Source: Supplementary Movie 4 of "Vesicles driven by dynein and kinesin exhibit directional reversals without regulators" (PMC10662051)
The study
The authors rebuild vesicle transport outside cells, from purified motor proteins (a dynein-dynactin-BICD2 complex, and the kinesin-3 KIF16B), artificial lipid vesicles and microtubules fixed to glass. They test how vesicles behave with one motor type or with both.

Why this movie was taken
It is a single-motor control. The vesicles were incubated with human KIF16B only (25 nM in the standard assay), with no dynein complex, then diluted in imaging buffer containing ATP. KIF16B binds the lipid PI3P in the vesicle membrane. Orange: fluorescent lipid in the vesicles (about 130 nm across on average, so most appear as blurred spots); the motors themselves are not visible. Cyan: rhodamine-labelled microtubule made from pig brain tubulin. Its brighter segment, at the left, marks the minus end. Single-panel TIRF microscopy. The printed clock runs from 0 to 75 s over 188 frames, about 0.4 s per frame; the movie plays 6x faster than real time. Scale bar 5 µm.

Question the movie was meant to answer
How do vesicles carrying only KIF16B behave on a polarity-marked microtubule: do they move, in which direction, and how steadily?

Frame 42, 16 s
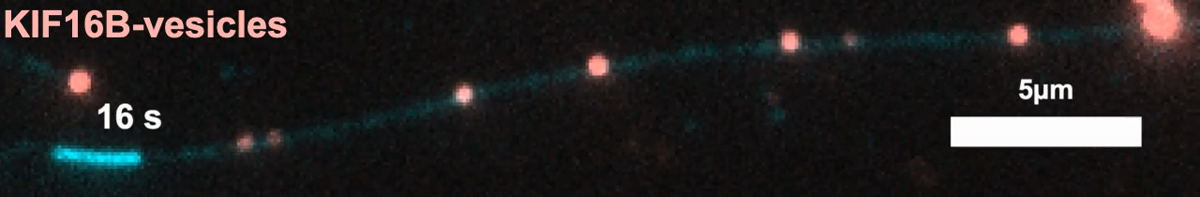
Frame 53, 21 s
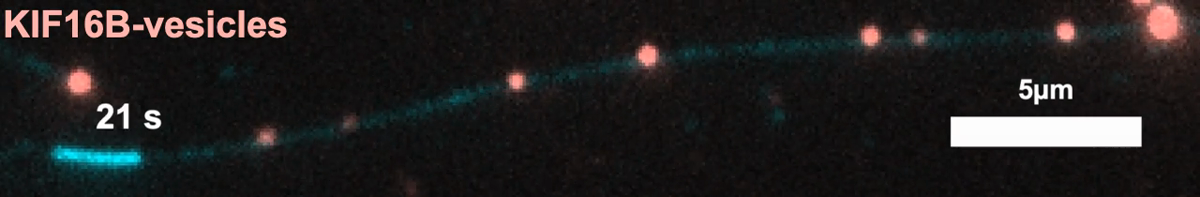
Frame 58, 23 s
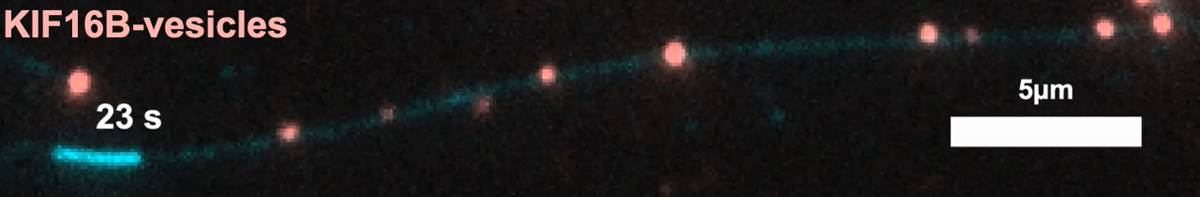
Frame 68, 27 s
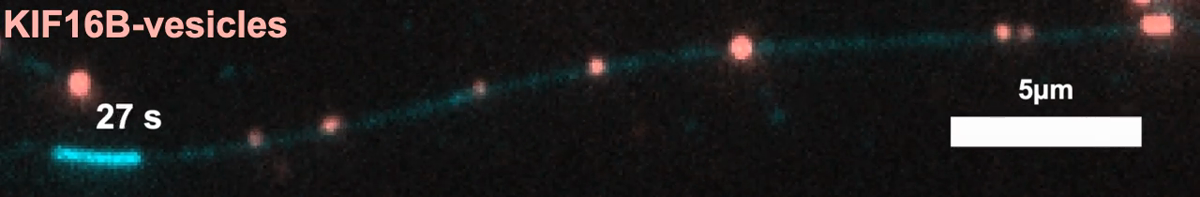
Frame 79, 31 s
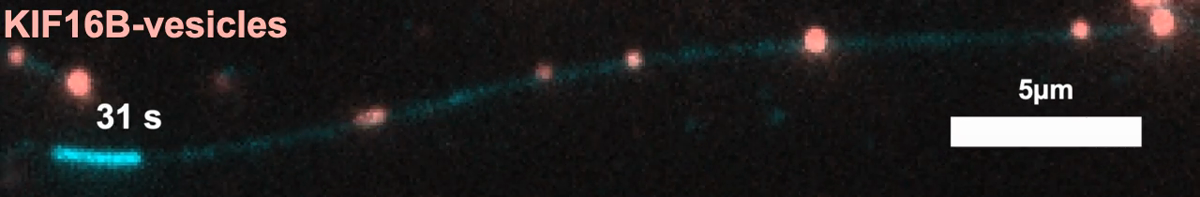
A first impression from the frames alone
A recurrent pause site: three different vesicles stall at nearly the same place at 15-17, 26-28 and 66-70 s. The notes argue stall by stall for vesicle-specific motor state. Lining up positions by eye across the sheets shows a shared site. The rear member of the original distal pair nearly stops here (frames 38-43). The faint original mid-track vesicle stops within about 0.3 µm of that point (frames 65-70) and is last resolved there. The dim vesicle of a later pair stalls there too (frames 166-171). Other vesicles cross the stretch at 0.4-0.8 µm/s, so any barrier is partial. A lattice defect, seam or protofilament-number change, or an immobile invisible motor blocking some protofilaments, would stop cargo on some paths only. Motor state and lattice may therefore both shape pausing. Three coincidences could still be chance.

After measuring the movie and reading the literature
Three vesicles stall near one dim spot
Three of the eight motor-driven vesicles tracked through one short stretch of a single microtubule stalled there, within about 0.4 µm and at the dimmest part of the track, but an overlap of three is common by chance, so a special stopping site is not proven.

Vesicles carrying only the plus-end motor KIF16B walk along a microtubule and now and then stop. The first reader saw three stop at about the same place and suggested a flaw in the track.

The test that claim needs does not support it. Scattering the roughly fifteen stalls at random puts three different vesicles within 0.5 µm somewhere in 20% of trials; the value runs from 0.04 to 0.94 with the pause definition. A transit-time test gives 0.09-0.51, and an independent detector finds no excess. My test would catch a site stopping four of eight vesicles 99% of the time but one stopping three only 26%, so only a strong barrier is excluded.

The stalls themselves are there. Of eight vesicles tracked through the stretch, three slow below 0.15 µm/s for 4.4, 1.6 and 2.8 s at 23.58, 23.40 and 23.77 µm, a spread of 0.37 µm, or 0.42 µm after drift correction. They need 2.4-5.8 s to cross 0.6 µm; the other five need 0.7-1.7 s. The second stall ends unresolved as a brighter vesicle overlaps it. The third vesicle's earlier identity is unresolved, though it is neither of the first two.

One finding favours a track feature. In vesicle-free frames the microtubule is dimmest, over 3-26 µm, at 23.5 µm in both movie halves. Shuffles give a cluster both this large and this dim only 0.2% of the time, but I chose that test after seeing the dip. Against it, six of the ten deepest dips have no stall nearby, including the second deepest, and the four that do are near chance (2.9 expected). Stalls elsewhere do not prefer dim lattice. With one tubulin in ten labelled, dim spots need no damage. The two other vesicle movies measured show neither repeated sites nor a significant link to dim lattice, though both contain dynein.

The paper reports KIF16B pauses, pools their frequency and duration (Fig. 4), and its Fig. 2c appears to plot this movie from about frame 40. I found no analysis of pause position. Pausing of multi-kinesin-1 cargo at defects is already described, as cited in the nearest paper I opened.

Seen: three of eight vesicles stalling near one dim spot of one microtubule. Untested: any cause. My judgement is chance 50%, weak track feature 36%, invisible obstacle 10%. More passes over the same microtubule would decide: a site predicts about a third stalling at 23.3-23.9 µm.

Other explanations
1. A weak, partial track feature at 23.5 µm (lattice defect, joint, protofilament change), about 36%. For: 3 of 8 stall on the deepest tubulin minimum, in both movie halves, joint P=0.002. Against: that test is post hoc. Of the ten deepest dips, four have a stall within 0.3 µm against 2.9 by chance (P=0.33), and two of those four are this same stretch; six, including the second deepest at 15.86 µm, have none. Other stalls show no dim-lattice preference (P=0.34 raw, 0.47 local), speed-brightness correlation is 0.057 (shift-null P=0.16). Movies 3 and 5 show no significant link (P 0.10-0.32; 0.86-0.97). Sparse labelling alone gives dim spots. No lattice structure was measured.
2. Immobile invisible motor or antibody/surface obstacle, about 10%. Must persist from about 14 to 70 s and block some paths. Untested. Sideways offsets (stalled -78 to -89 nm; crossing -71 to -129 nm) overlap, and are confounded by brightness.
3. Vesicle-vesicle interference for all three, about 3%. V3 stalled before V2 reached it; V4 stalled alone.
4. Drift, repeated frames or tracking error, about 1%.

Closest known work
Nearest opened: PMC5347089 (Gramlich 2017, passages). Single kinesin-1 dissociates but does not preferentially pause at annealed sites; it states that earlier work by the group found few-motor cargos dissociate and many-motor cargos pause at defects. Same: location-dependent pausing of multi-kinesin cargo in vitro. Differs: kinesin-1, defects made visible, many microtubules. Left as new, if real: KIF16B on lipid vesicles, one site, one microtubule, 3 of 8 vesicles. PMC4880806 (Liang 2016, that earlier study) could not be opened. PMC6783262 (kinesin and dynein bypassing obstacles): abstract opening only, single kinesin-1 blocked, teams bypass. PMC11526910 (kinesin-1 liposomes): opened, no match for pause, defect or roadblock. No shared-pause-site paper for kinesin-3 liposomes surfaced in 7 searches.

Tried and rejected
Drift, repeated frames and tracking error as causes. Sideways (protofilament) difference between stalled and crossing vesicles: not separable from brightness. General link of stalls to dim lattice: none on this track or in Movies 3 and 5. Recurrent stall sites in Movies 3 and 5: not above shuffled. Collision as cause of V3's stall. A second hotspot at 12.2 µm: only at the loosest thresholds, P=0.11-0.19. Identifying Vd by brightness: unresolved. Not run, because the data do not exist: labelled motor, lattice-defect readout, a longer recording of this microtubule.

